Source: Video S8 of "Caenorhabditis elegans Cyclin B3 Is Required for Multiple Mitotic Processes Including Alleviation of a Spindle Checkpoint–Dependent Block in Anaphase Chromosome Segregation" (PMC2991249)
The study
The authors deplete the B-type cyclin CYB-3 by feeding worms bacteria that express double-stranded RNA (RNAi), film fertilised oocytes and early embryos, and ask what CYB-3 does in cell division. They also deplete CYB-3 together with other proteins, including the spindle checkpoint protein MDF-1 (Mad1).

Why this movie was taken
It is the dilution control for the double-depletion experiments. The cyb-3 RNAi bacteria were mixed with bacteria carrying the empty RNAi vector, so that the embryo can be compared with ones depleted of both CYB-3 and MDF-1. It shows a one-cell embryo from a strain OD57 mother, covering the first mitosis. Red is mCherry::histone H2B (chromosomes); green is GFP::alpha-tubulin (microtubules). Single two-colour panel, spinning disk confocal, 60x lens, z-sections 1 µm apart. The methods give 30 s between images for live imaging in general; no clock or scale bar is visible in the frames supplied, and orientation is not stated for this movie.

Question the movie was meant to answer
How do the chromosomes and spindle behave, and with what timing, during the first mitosis when CYB-3 is depleted using diluted RNAi bacteria?

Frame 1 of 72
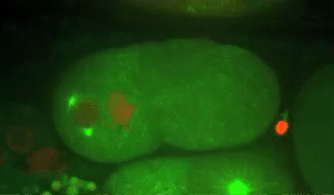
This is a fertilised *C. elegans* egg before its first mitosis. Normally the sperm brings a pronucleus and the centrosomes. The oocyte finishes meiosis, discards polar bodies and forms its own pronucleus, which dynein draws along microtubules to the sperm's. The joined pair then centres and rotates, the nuclear envelopes break down, and Cdk1 with its B-type cyclins drives condensation, spindle assembly and progress to anaphase. MDF-1 acts in the checkpoint that delays anaphase when kinetochores are improperly attached. The film asks what diluted cyb-3 RNAi does on its own, so that any change after MDF-1 co-depletion is not simply weaker CYB-3 knockdown.

The zygote is now in late interphase or prophase, with its pronuclei close to meeting. Two compact GFP::tubulin asters flank a round, dim nucleus, which marks it as the sperm pronucleus and its end as posterior. The H2B-bright polar body outside the opposite end supports this. The neighbouring, brighter nuclear material is probably the oocyte pronucleus, already migrated posteriorly. It looks lobed, with small satellites, perhaps because chromosomes missegregated in meiosis, though overlapping nuclei could look similar. Cortical contractility still pinches the cell near its middle, consistent with a pseudocleavage furrow. No spindle has formed. Surrounding nuclei and granules suggest filming inside the mother.

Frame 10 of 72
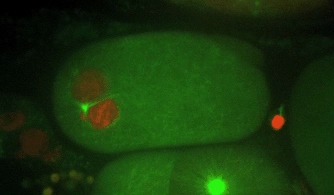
The pronuclei have met and the zygote is moving into prophase. The oocyte pronucleus, presumably pulled by dynein along microtubules, touched the sperm pronucleus within about three frames, beside one of the sperm centrosomes. That aster now sits in the cleft between the two nuclei, sending GFP::tubulin fibres along their shared border. The other aster fades from view, probably by leaving the imaged plane as the pair turns.

H2B in the oocyte pronucleus has resolved into thick strands, so its chromosomes are condensing. The sperm pronucleus has enlarged and brightened, as expected with nuclear import, but its chromatin stays diffuse. The oocyte nucleus also leads in the study's control embryo, so the order is probably normal. There, however, the sperm chromatin shows threads within about two minutes of meeting; here it does not after three, if frames are 30 s apart. Low CYB-3 could widen this lag by limiting Cdk1 activity, though one focal plane cannot prove that. A small H2B-positive body beside the shared aster still suggests a meiotic error.

The pseudocleavage furrow has relaxed, yet the pair stays posterior with no spindle, whereas the control pair centres within a few minutes of meeting.

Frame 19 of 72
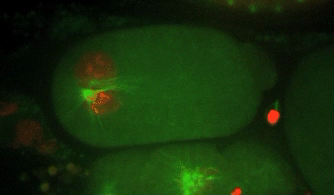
The zygote is entering mitosis one nucleus at a time while its centrosomes rearrange. The second aster has returned at the posterior face of the sperm pronucleus, moved into the cleft beside the first and, after the two briefly merged, reappeared as a dimmer focus on the anterior side of the bright one. One centrosome is therefore probably passing between the nuclei toward the anterior, which would turn the pair onto the long axis. Fibres already fan anteriorly from it, but this is not yet a spindle.

H2B in the oocyte pronucleus has tightened into bright threads gathered near the bright aster, leaving a faint haze. Its interior has stopped excluding GFP::tubulin, which suggests that the envelope has opened, although an aster so close adds signal of its own. The sperm pronucleus has swollen, still excludes tubulin, and its chromatin is only forming patches, so the lag between the two nuclei persists, consistent with low CYB-3 slowing mitotic entry unevenly.

The bright aster has strengthened, as expected of a maturing centrosome. The pair has still not centred, a step the control completes before envelope breakdown. In the neighbouring embryo, an aster is fragmenting as the cortex indents, suggesting mitotic exit.

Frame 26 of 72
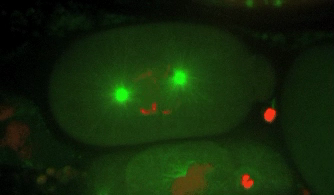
The zygote has centred its pronuclei and gone from late prophase into early prometaphase. The second centrosome has completed its move to the anterior side of the sperm pronucleus. The pair has shifted anteriorly with its centrosomes roughly along the long axis, probably pulled by dynein acting on astral microtubules. If frames are 30 s apart, centring took about ten minutes from pronuclear contact, against two to three in the study's control embryo, so this step is strongly delayed.

The sperm pronucleus kept its diffuse H2B until after this move, then lost it within about two frames as its chromatin thinned into threads. Its envelope has therefore probably become permeable, some three minutes after the oocyte pronucleus; in the control both nuclei open within one 30 s frame. Low CYB-3 may delay mitotic entry here but has not blocked it.

Both asters have grown brighter and more compact, as maturing centrosomes do. Yet the two chromosome sets remain on opposite sides of the interpolar space: oocyte chromosomes as short, dense rods, sperm chromosomes as fainter threads. No metaphase plate or dense spindle has formed.

In the neighbouring embryo, decondensed chromatin expands beside a shrinking aster, supporting mitotic exit.

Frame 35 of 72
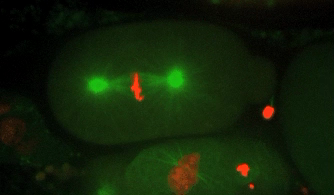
The zygote has built a bipolar spindle and brought both parental chromosome sets onto one metaphase plate. The poles first moved apart by nearly a third, mainly through the posterior one and almost entirely within three frames, before any plate existed. The oocyte and sperm chromosomes then met as a loose cluster and tightened into a plate midway between the poles. GFP::tubulin fibres now bridge each pole and the plate, so kinetochores have probably captured microtubules from both sides.

One H2B-positive body stayed near the anterior pole while the plate formed, then crossed the half-spindle in about a minute and a half and appears to have joined the plate, where a small hook remains. This pause and rapid crossing suggest a chromosome attached to one pole until its kinetochore caught fibres from the other, although the meiotic stray seen earlier could be the same body. Partial CYB-3 loss therefore still permits congression here. Such a straggler could keep the MDF-1 checkpoint active, but delay cannot yet be judged. Sisters have not visibly separated.

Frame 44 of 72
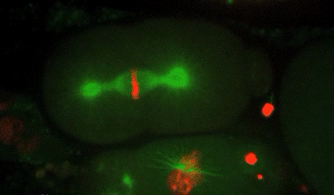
The zygote appears to be starting mitotic exit without separating its sister chromatids. The H2B hook has been absorbed and the chromosomes have tightened into a thin, straight plate, so congression succeeded, but no gap has opened within it. If frames are 30 s apart, a plate has now lasted about six and a half minutes since it first formed; the study's control holds its plate for about two minutes and then splits it.

The spindle shows no anaphase elongation: its poles stay roughly as far apart as before, joined by thin necks of microtubules to a wider array around the plate. The anterior aster has broadened and developed a dimmer centre while the posterior one has shrunk, as centrosomes do late in mitosis. The cortex now dips on both sides near the plate, consistent with an early cleavage furrow.

Low CYB-3 may therefore let cortical and centrosomal exit begin before separase removes cohesin. The MDF-1 checkpoint is the likely brake on the sisters, since the study's embryo depleted of both CYB-3 and MDF-1 does separate them, and a persistent checkpoint-dependent block has been reported after CYB-3 loss (PMC3411242). That brake does not readily explain the furrow.

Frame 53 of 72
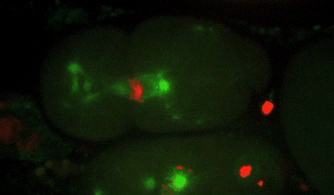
The zygote is leaving mitosis with its sister chromatids still together, so chromosome segregation has fallen out of step with centrosome disassembly and cytokinesis. The anterior aster opens first, into a ring of GFP::tubulin whose fragments spread toward the cortex, while the posterior one flattens and breaks up later. Cortical dynein pulling on astral microtubules probably tears weakening pericentriolar material apart, as cortical pulling does in normal embryos during mitotic exit (PMC5829501).

A compact focus persists at the anterior spindle end and brightens, perhaps the centrioles with fresh material. It now lies about 40% closer to the plate, so this half-spindle has shortened without moving sisters apart. The H2B plate loosens into a shorter, wider, ragged band, so the chromosomes are losing their alignment. They stay compact and do not round up into nuclei, as the control's separated sets do by the time its furrow ingresses. The furrow deepens on both sides toward the band.

This argues against a checkpoint arrest of the whole cycle, although a local or earlier block to cohesin removal remains possible. The neighbouring embryo has recondensed its chromatin beside a brightening aster, probably re-entering mitosis.

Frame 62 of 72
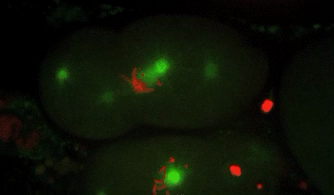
The zygote has gone through its centrosome cycle without dividing its chromosomes or completing cytokinesis, and is probably heading into another mitosis with unseparated sisters. The posterior aster's debris clears to leave two round GFP::tubulin foci, one near the posterior cortex and one nearer the chromatin. On the anterior side, a second, dimmer focus appears beyond the bright one still tied to the chromatin. These are probably the four centrosomes expected once each pole's centrioles disengage and recruit new pericentriolar material. Mitotic centrioles in *C. elegans* can separate as cortical forces act on disassembling pericentriolar material (PMC3722485), so this step need not wait for sister separation.

The H2B band has spread into separate rods and threads. Several curve around the dense microtubule bundle toward the bright anterior pole, and one strand points the other way, toward the posterior. No round nucleus has formed, so the chromosomes have scattered from the plate while condensed, or decondensed only briefly. The strong bundle on one side leaves the spindle lopsided and tilted.

The furrow has stopped deepening but not clearly regressed. Cytokinesis is stalling, perhaps because no anaphase midzone formed to sustain it.

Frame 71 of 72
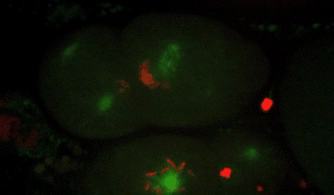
The zygote appears to be leaving mitosis a second time, again without dividing its genome evenly. The bright anterior centrosome broadens, then opens into a dim, fibrous GFP::tubulin shell, much as it did at the first exit, and its dense bundle to the chromosomes dissolves. The dimmer focus beyond it stretches and fades almost to nothing, and the posterior focus near the cortex also elongates and dims, consistent with cortical pulling on weakening pericentriolar material. The posterior focus nearer the chromatin brightens, perhaps by entering the focal plane.

The H2B rods merge into a smoother, dimmer mass, probably decondensing chromatin, although no round nucleus has formed. The neighbour's chromosomes stay sharp and rod-like, so bleaching is an unlikely cause. A faint H2B cluster has separated from the mass and lies toward the nearer posterior focus, probably a few chromosomes pulled away rather than a balanced anaphase set.

The furrow deepens again by roughly half, but on one side only, which suggests a renewed burst of contractility with the second exit; it remains far from dividing the cell. Centrosomes, chromatin and probably cortex thus keep cycling despite failed segregation. Diluted cyb-3 RNAi remains potent here, so any rescue by MDF-1 co-depletion could not readily be blamed on dilution.

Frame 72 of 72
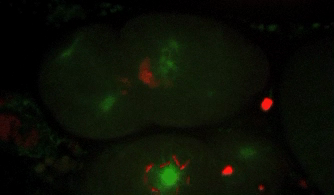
The zygote continues its second mitotic exit, and its centrosomes are coming apart while most of its chromatin stays in one mass. The anterior GFP::tubulin shell breaks from a continuous outline into separate clumps. The posterior focus near the cortex draws out into a thinner streak, as expected if dynein there pulls on weakening pericentriolar material. The posterior focus nearer the chromatin is elongated and a little dimmer, so it seems to be joining the same exit.

The main H2B mass is slightly smoother and stays put. The small posterior cluster remains separate but moves no nearer its pole, so this is not a late anaphase. The furrow keeps its deeper notch on one side.

Over the whole film, chromosomes congressed but never separated evenly, while the centrosomes broke up, re-formed and broke up again. This fits low CYB-3 blocking segregation more than cell-cycle progress. This film alone cannot show whether MDF-1 contributes, but the companion embryo depleted of both proteins does separate its sisters, which points to the checkpoint.

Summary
In a normal zygote, Cdk1–cyclin B drives chromosome condensation and spindle assembly, then separase releases the sister chromatids as the cell exits mitosis. Times below assume 30 s per frame, starting at frame 1. The pronuclei touched posteriorly by about 1.5 min but centred only near 12 min. The oocyte pronucleus condensed first and probably lost its envelope barrier between 7 and 9 min; the sperm pronucleus followed near 12–12.5 min. Both chromosome sets formed a plate by 15 min, joined by a last straggler by 17 min, and the plate was tight and straight by 19 min. Its sisters never visibly separated. A furrow nevertheless began near 21.5 min, the anterior centrosome opened at 23–24 min, and both centrosomes had broken up by 26 min. Four compact tubulin foci, probably centrosomes from disengaged centrioles, stood by 30.5 min beside scattered H2B rods and a lopsided spindle. By 35–35.5 min those asters were coming apart, most chromatin had become one smoother mass, and the stalled furrow had deepened again on one side. Segregation therefore failed while centrosomal and cortical events continued.

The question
The movie answers this largely. The spindle became bipolar and aligned the chromosomes (frames 35 and 44), but no balanced anaphase followed (frames 44–72). Centring took about ten minutes from contact, against two to three in the study's control. From loss of the sperm nuclear barrier (frame 25) to the first exit signs (frame 44) took about 9.5 min, and sisters were still joined; the control split its sisters about 3 min after barrier loss, and wild-type zygotes average 132 s (PMC3411242). The delay did not become a lasting arrest, since centrosomes broke up, re-formed and broke up again (frames 53, 62, 71 and 72). Diluted cyb-3 RNAi thus remains potent in this embryo. A second embryo given the same mixture (Video S27) also keeps one plate while a furrow forms. The cyb-3+mdf-1 embryo (Video S10) separates its sisters, which dilution alone therefore does not explain. An embryo labelled dilute cyb-3 RNAi (Video S30) also separates them, so dose matters. Envelope opening is inferred. This film has no clock, but the control and cyb-3 films of the same strain carry one reading 30 s. A few embryos cannot show the full variability.

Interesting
1. The oocyte pronucleus lost its barrier about three minutes before the sperm pronucleus (frames 19–25), whereas both opened within one 30 s frame in the control. Earlier oocyte condensation also occurs in the control, so that part is probably normal. The two nuclei opened together in the cyb-3+mdf-1 embryo, so the asynchrony may reflect meiotic damage or variable knockdown rather than CYB-3 loss itself. The asynchrony is fairly certain, its cause is not. An envelope marker, a replication marker and partial Cdk1 depletion would test this.

2. The anterior centrosome opened first, yet a compact focus kept a dense microtubule bundle to the chromosomes (frames 53–62). Unequal cortical pulling, or attachment to unseparated chromatin, could explain this. Confidence is moderate because the focal plane may mislead. SAS-4 and SPD-5 markers, with GPR-1/2 depletion, would help.

3. The neighbouring embryo's rod-like chromosomes surround a bright aster (frame 72), after an earlier apparent mitotic exit. It may be re-entering mitosis with a monopolar-like spindle and unsegregated chromosomes. Confidence is low, since much of it lies outside the field. Full-volume imaging with chromosome and centriole counts would test this.

